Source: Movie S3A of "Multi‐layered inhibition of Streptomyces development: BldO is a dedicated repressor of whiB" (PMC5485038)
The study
The authors delete bldO, a gene encoding a putative transcription factor, in the filamentous bacterium Streptomyces venezuelae, and ask what it does in the life cycle by filming living cells of different strains in a microfluidic device.

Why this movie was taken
It is the complementation control. The strain lacks bldO at its native place but carries a single copy, under its own promoter, at another chromosomal site (ΦBT1). It also carries a fusion of the cell division protein FtsZ to the yellow fluorescent protein YPet, which is not visible here: this is the DIC (grey) channel only, a single panel. Spores were loaded and nutrient broth (DNB) flowed throughout at 30°C, with a 100x objective. Images were taken every hour for the first 8 h, then every 20 min; the clock at bottom left (h:min) runs from 01:00 to 20:40. No scale bar.

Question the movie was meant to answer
When the deleted gene is put back, how do the cells grow and develop, when does their form change, and how much of the biomass changes?

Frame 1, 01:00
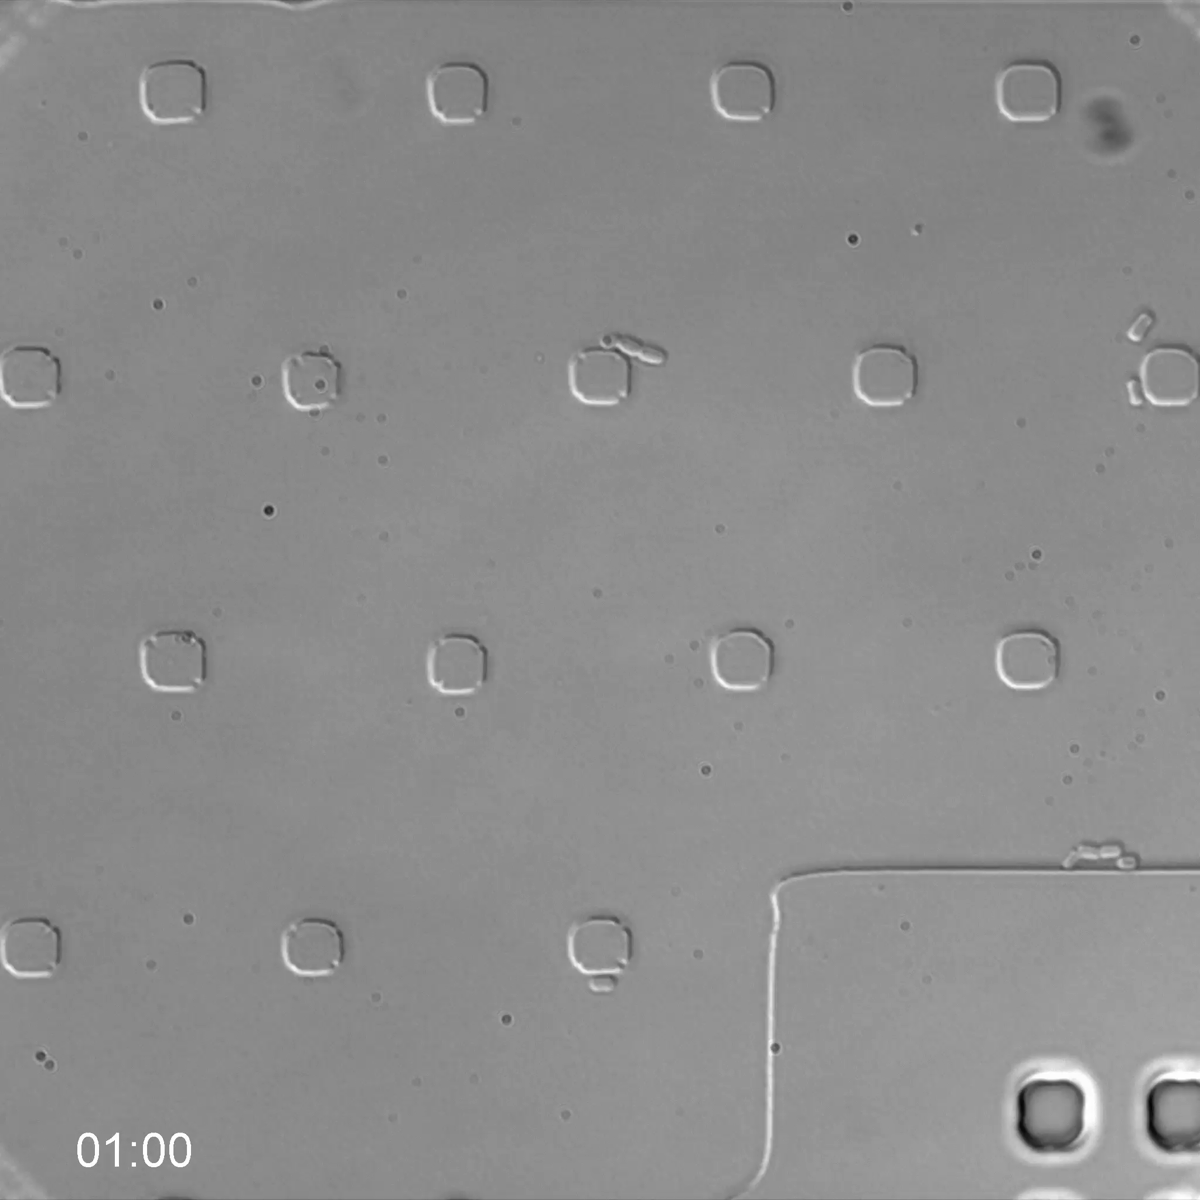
The system is Streptomyces venezuelae, a filamentous bacterium that alternates between dormant spores and a branching mycelium. A spore normally rehydrates, resumes metabolism and sends out germ tubes. These extend only at their tips, where DivIVA-based polarisomes direct new wall synthesis, and they branch into hyphae with few cross-walls. Later, as nutrients run down, hyphae stop growing and FtsZ assembles into ladders of rings that cut them into chains of spores. In this species that can happen submerged, so it can be followed in a flow chamber.

Bld regulators control entry into this reproductive phase. The published work identifies BldO as a repressor of whiB, a gene needed to start sporulation septation, so losing it makes cells sporulate too early and too extensively. Here bldO is restored at ΦBT1, so a working copy should bring back a long vegetative phase and restrain sporulation. FtsZ-YPet is invisible in DIC, so only cell form can report this.

At 1 h the founders are still spores: a handful of short, blunt rods, single or in short chains that probably never separated, lodged against the square pillars and the chamber step. None shows a clear germ tube, so growth has yet to become polarised. The round specks are too small and uniform to count as spores with confidence.

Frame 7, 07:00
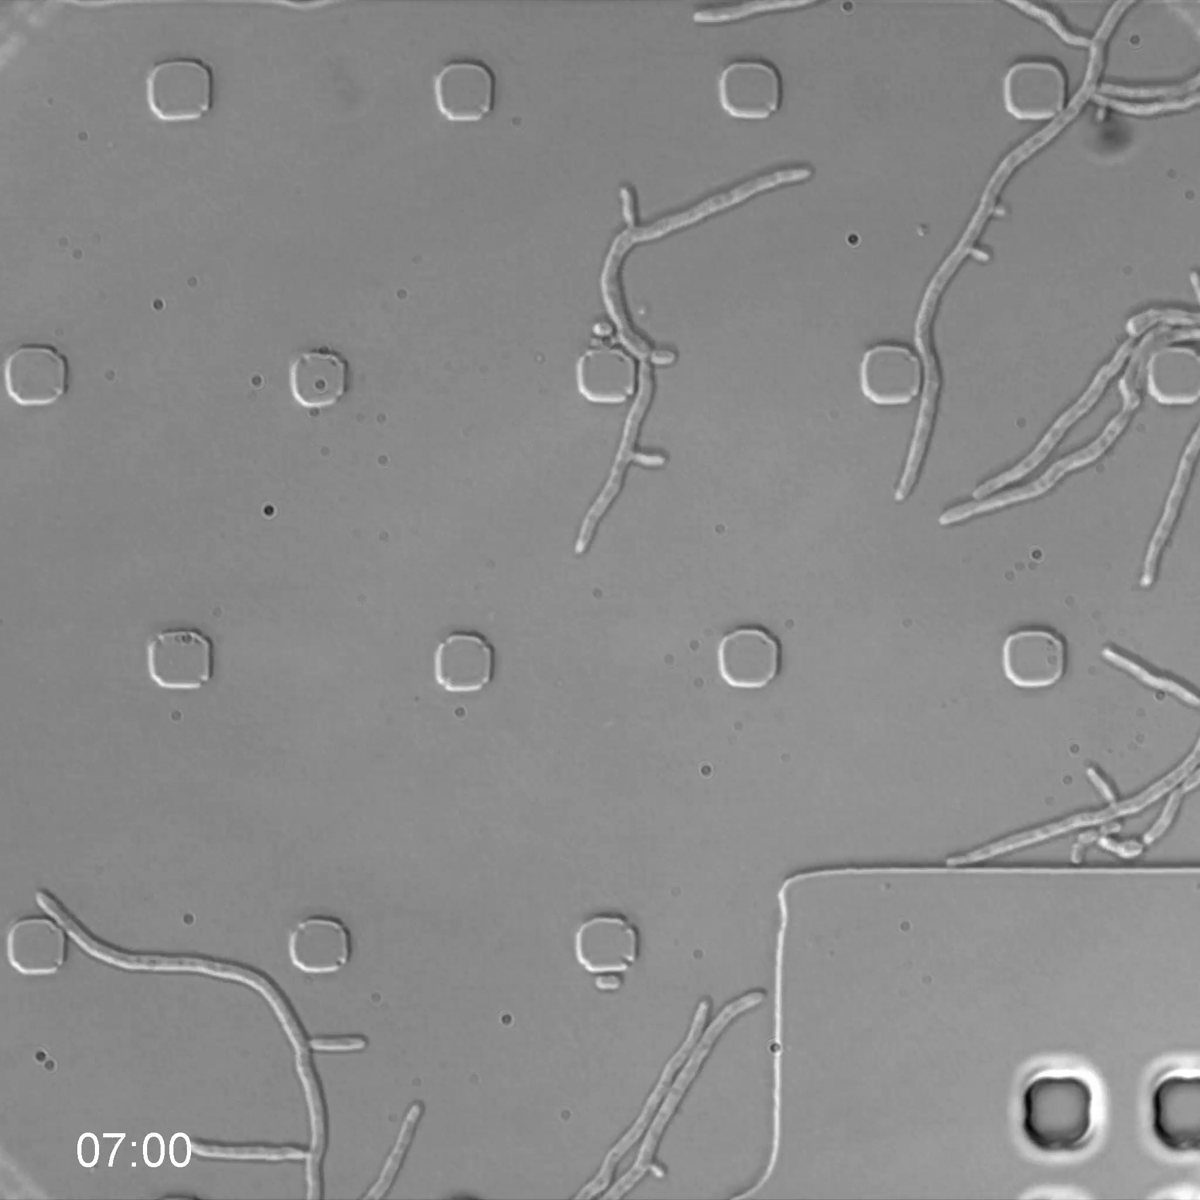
The spores have broken dormancy and entered vegetative growth, but not in step. For about three hours the founders swell slightly without polarising, as expected while they rehydrate and rebuild metabolism. By 4 h a spore beside the pillar at the edge of the view has already sent out a long germ tube, and the chain at the central pillar has a short one. The central tube lengthens by 5 h, a second tip grows the opposite way by 6 h, and by 7 h both arms are long hyphae with short side branches. Those branches arise well behind the tips, which fits DivIVA foci marking new growth sites on the lateral wall. Because each branch adds another elongating tip, biomass gain accelerates.

Other hyphae grow in from founders outside the view, so the visible spores are not the only source of biomass. The group on the chamber step stays quiet until about 6 h and starts to send out short tubes at 7 h. The blunt end cell of the central chain and the spore under the lower pillar remain ungerminated.

The hyphae are smooth and show no regular constrictions, so there is no sign of sporulation. That suits restored BldO, but it is too early to test repression.

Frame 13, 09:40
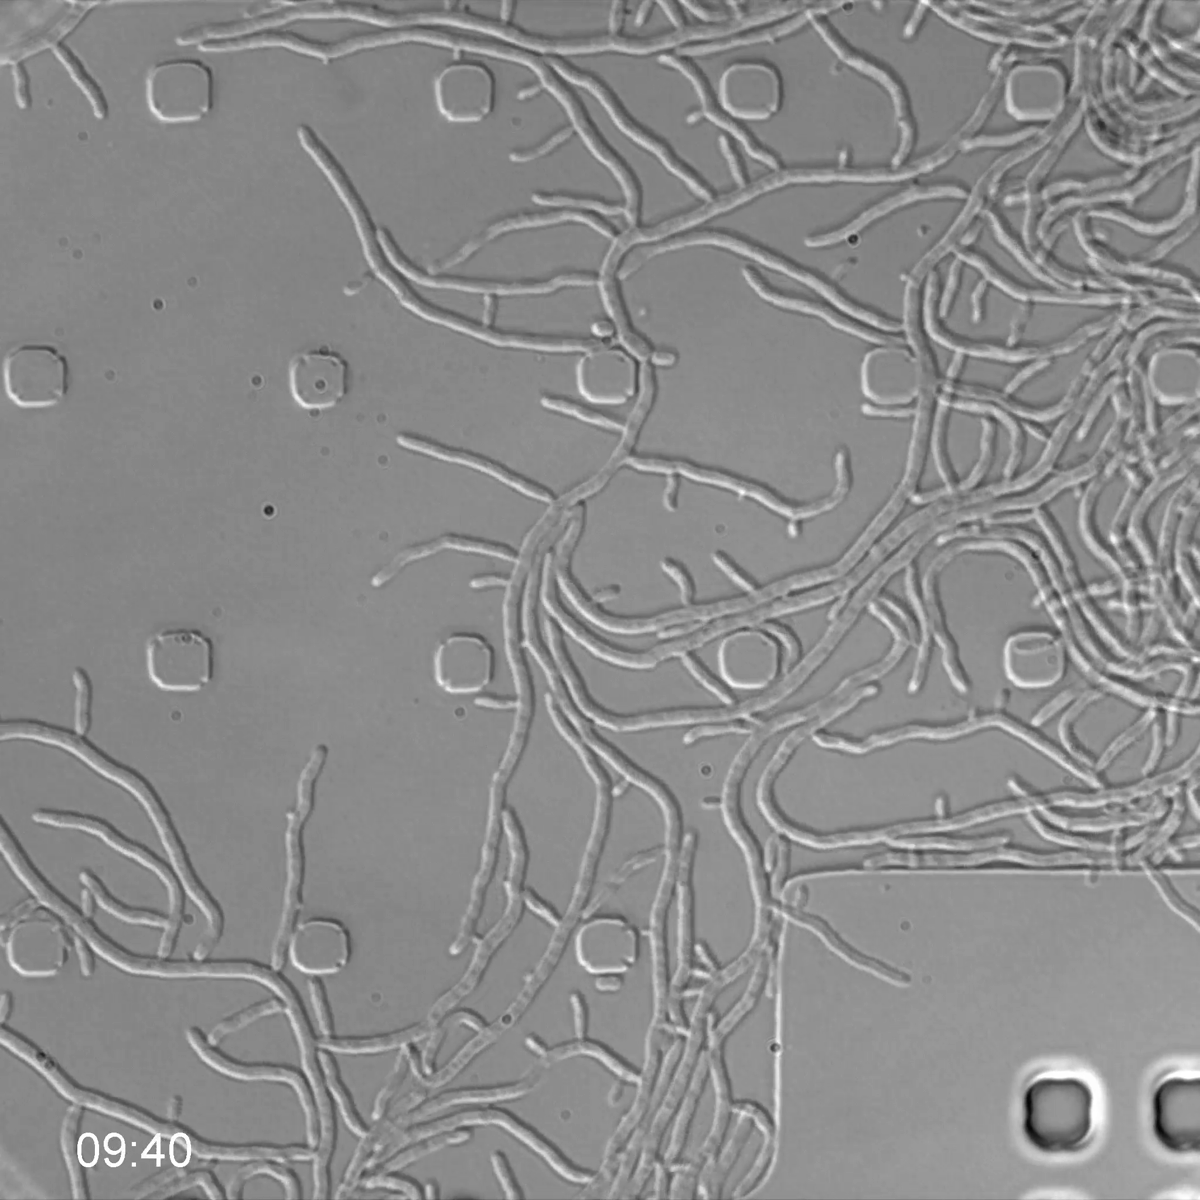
The mycelium is now in rapid vegetative growth, and branching drives most of the gain. Older side branches have become long hyphae bearing their own stubs, so elongating tips multiply, and hyphae toward the crowded side already overlap in layers. The apparent halt of all tips between 08:00 and 08:20 coincides with the switch in imaging interval, so it is probably a timing artefact.

Germination stays incomplete. The short blunt cell at the end of the central founding chain has kept its size and shape since 01:00, while its neighbour in the same chain has produced both long arms. Sister spores under identical flow therefore differ in whether they leave dormancy; this one may be slow or dead. Around 09:00 incoming hyphae reach the founder's lower arm, then turn and run alongside it. The arm bows away from them by 09:40, suggesting that turgor-driven tips push on a flexible older wall.

The spore under the lower pillar still has not germinated either. Individually visible hyphae remain smooth, without regular constrictions, so the complemented strain remains vegetative; how well BldO restrains later sporulation is still untested.

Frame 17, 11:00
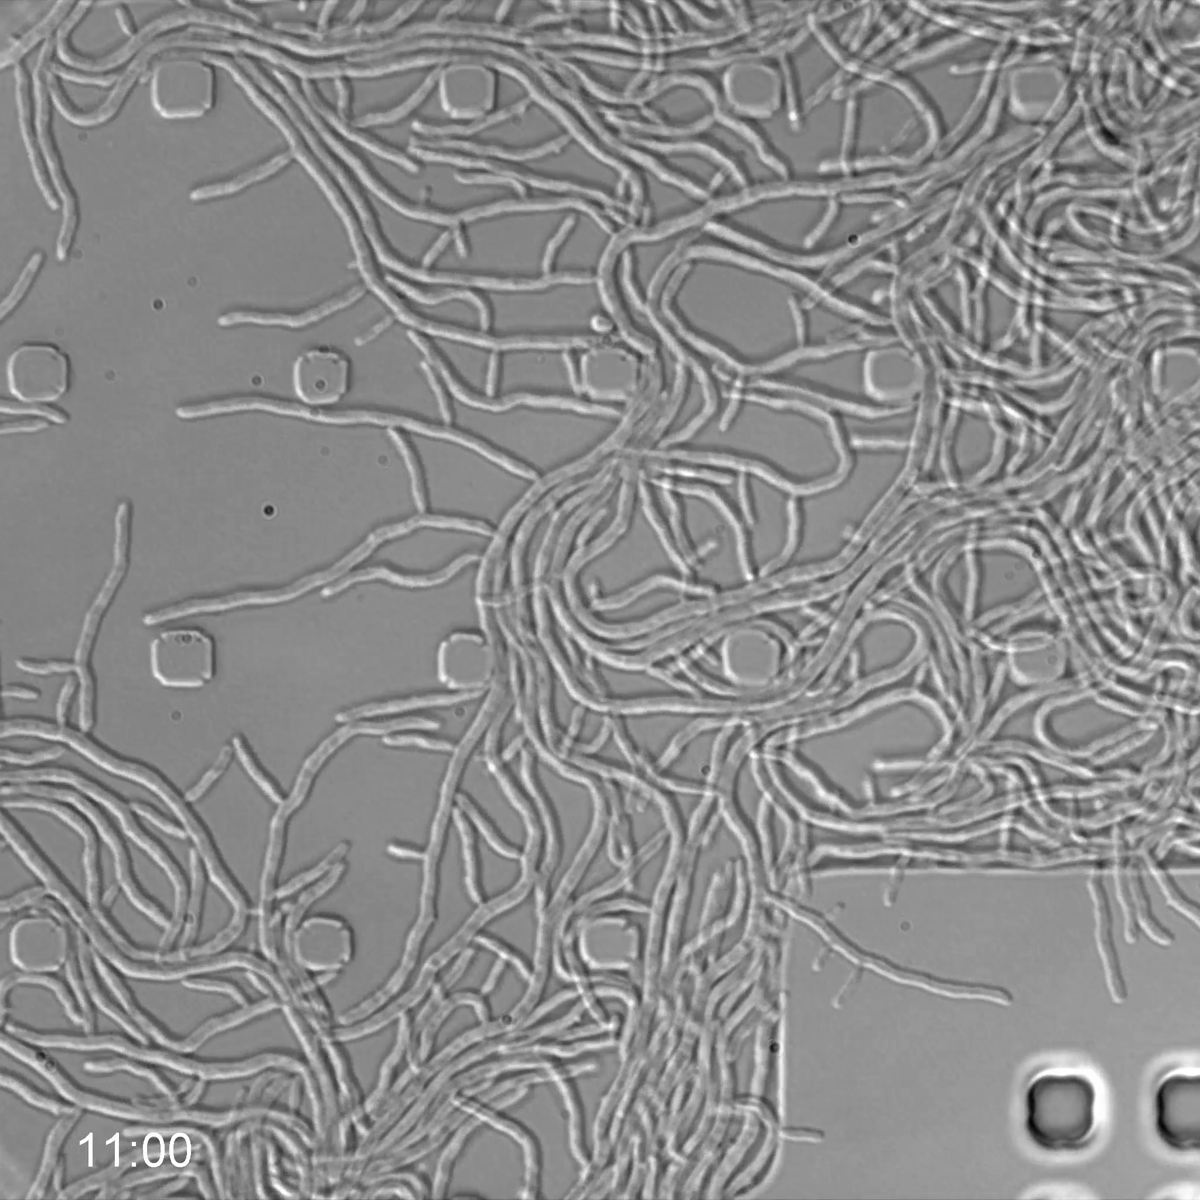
The mycelium is still in its vegetative phase, filling in behind an advancing edge. The two leading tips entering open space from the founder's lower arm extend at a nearly even pace throughout, so nothing suggests nutrient limitation there. A hypha on the chamber step slows to roughly half its earlier rate. The cause is unclear: local confinement, or less secretory material delivered to that tip, are both possible.

In the interior, new branches subdivide the gaps and increasingly meet neighbours. Some tips turn and follow older hyphae, so the founder's arm becomes part of a thick bundle. One short branch reaches such a bundle at 10:20 and makes no obvious further progress, while others cross it. Crowding therefore redirects or blocks tips individually, probably by mechanical contact in the shallow chamber.

The ungerminated cell of the central chain and the spore under the lower pillar are now hidden by hyphae. Resolvable hyphae remain smooth. The FtsZ-YPet channel of this same field (Movie S3B) agrees: up to 11:00 it shows isolated, widely spaced rings, the pattern of vegetative cross-walls rather than of sporulation.

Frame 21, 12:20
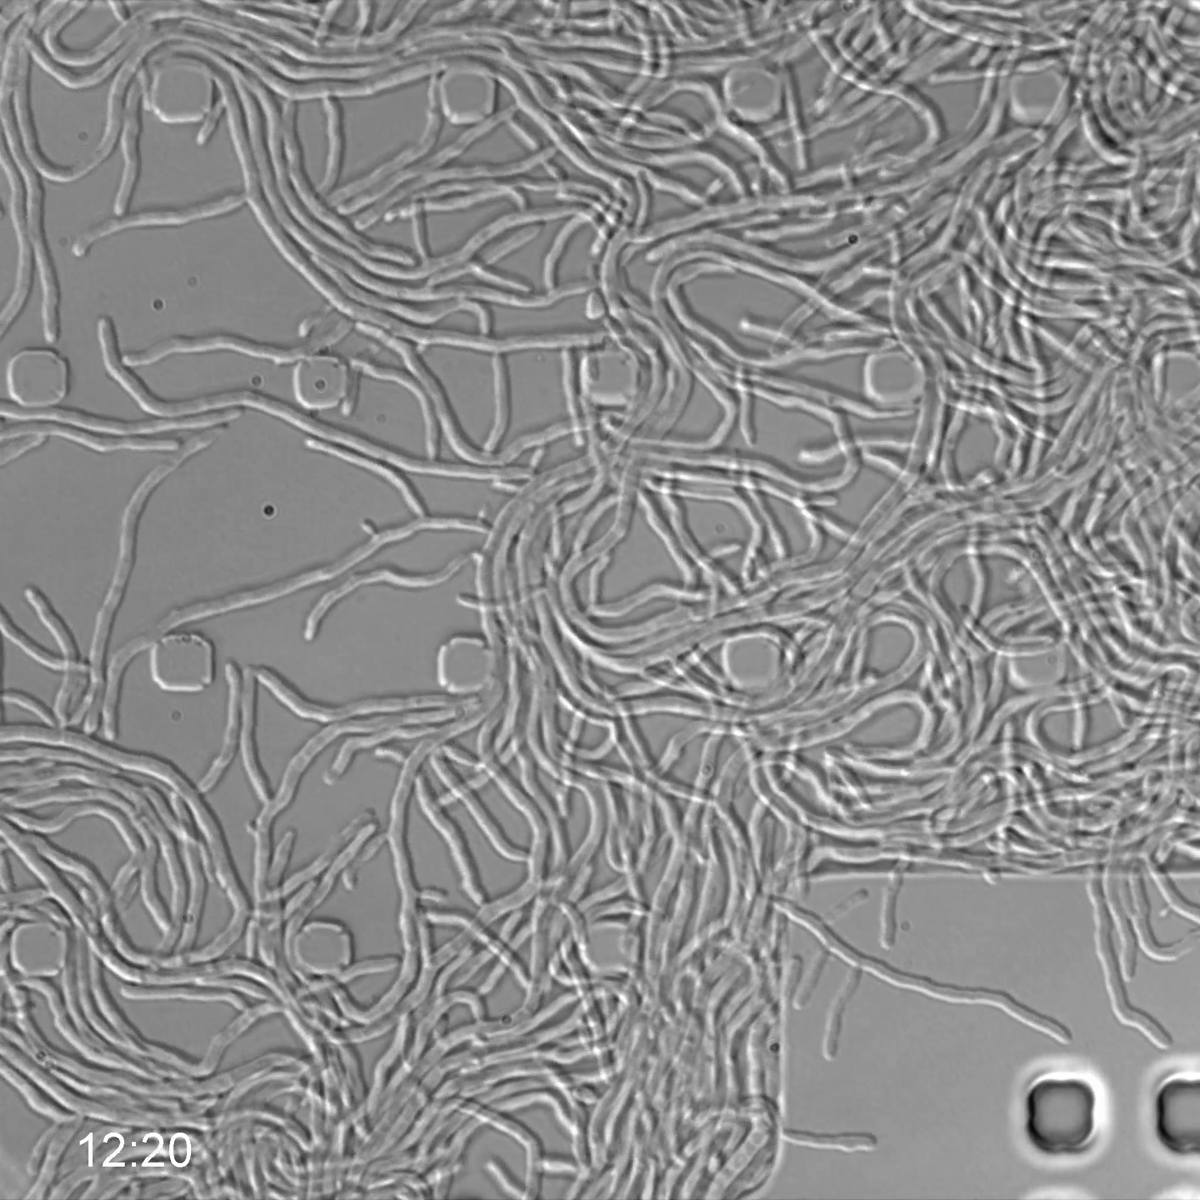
The first hyphae now commit to sporulation, before their outline changes. In the FtsZ-YPet channel of this field (Movie S3B), isolated rings give way to regularly spaced ladders between 11:40 and 12:20, in the curved bundle near the lower pillars and in hyphae pressed against the side of the chamber step. The same hyphae still look smooth in DIC, so septation has probably not yet pinched the wall.

Elsewhere vegetative growth continues. One leading tip curves past a pillar and approaches the neighbouring mycelium, the other bends but keeps advancing, hyphae on the chamber step lengthen slowly, and neighbouring hyphae pack into thicker bundles.

Two side branches beside the open space behave differently. They lengthen until about 11:40, then barely advance through 12:20, and the curved one has free space ahead, so collision cannot explain its stop. They form no ladder: between 11:40 and 12:00 isolated FtsZ rings in this part of the hyphae fade and the diffuse signal rises. Arrest without a ladder points to compartments that are failing, perhaps through lost energy or precursor supply, rather than to sporulation; that is a guess.

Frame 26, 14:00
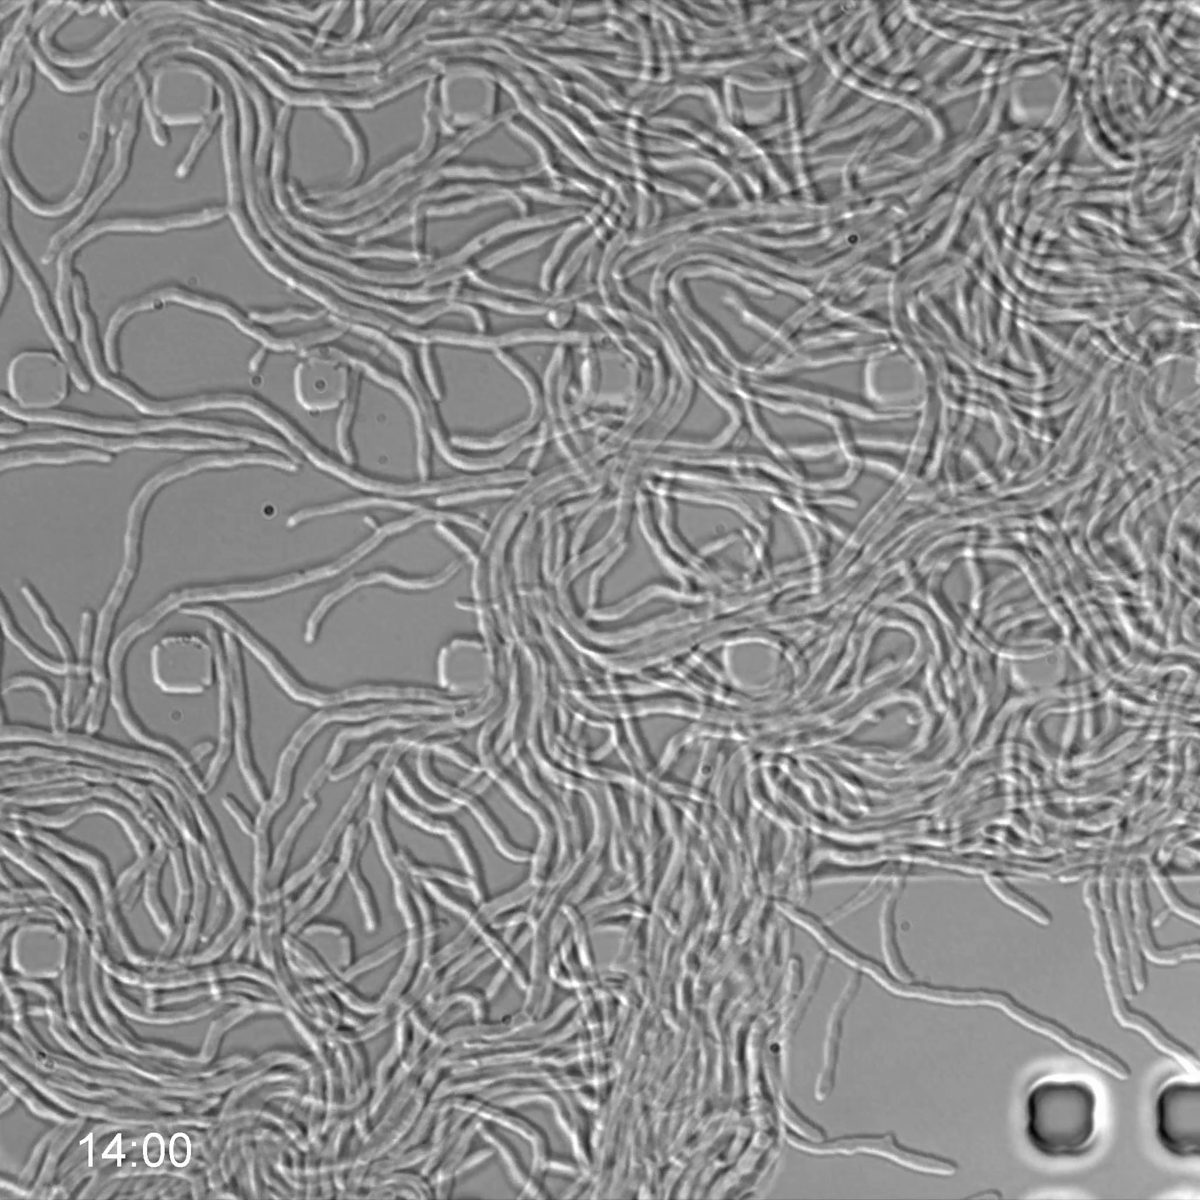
More hyphae are building sporulation septa while others still grow and push. In the FtsZ-YPet channel (Movie S3B) the ladders in the curved bundle are bright by 13:20, new ones run along two hyphae near the neighbouring pillar by 14:00, and faint ones begin in a long hypha on the chamber step. In DIC some of these hyphae show only fine cross-bands in a nearly smooth outline, so ring assembly precedes constriction.

Near the founder's arm, one hypha grows down to meet an oncoming tip around 13:00, then aligns with it; this is probably overlap, not fusion. A neighbouring hypha's tip gains little ground while the filament behind it arches, as expected if continued extension at an obstructed tip buckles the older wall. Hyphae on the chamber step still advance, and fresh side branches appear there and beside the pillars.

The two stalled branches remain arrested. One keeps its position; the other swings sideways after 13:20 without clear lengthening, so it is probably being displaced. Both keep their DIC contrast, but their diffuse FtsZ-YPet signal sinks to background by about 13:40, while the stretch beyond a neighbouring cross-wall keeps its signal. The protein has probably leaked out or been degraded, an early sign that these compartments are dying.

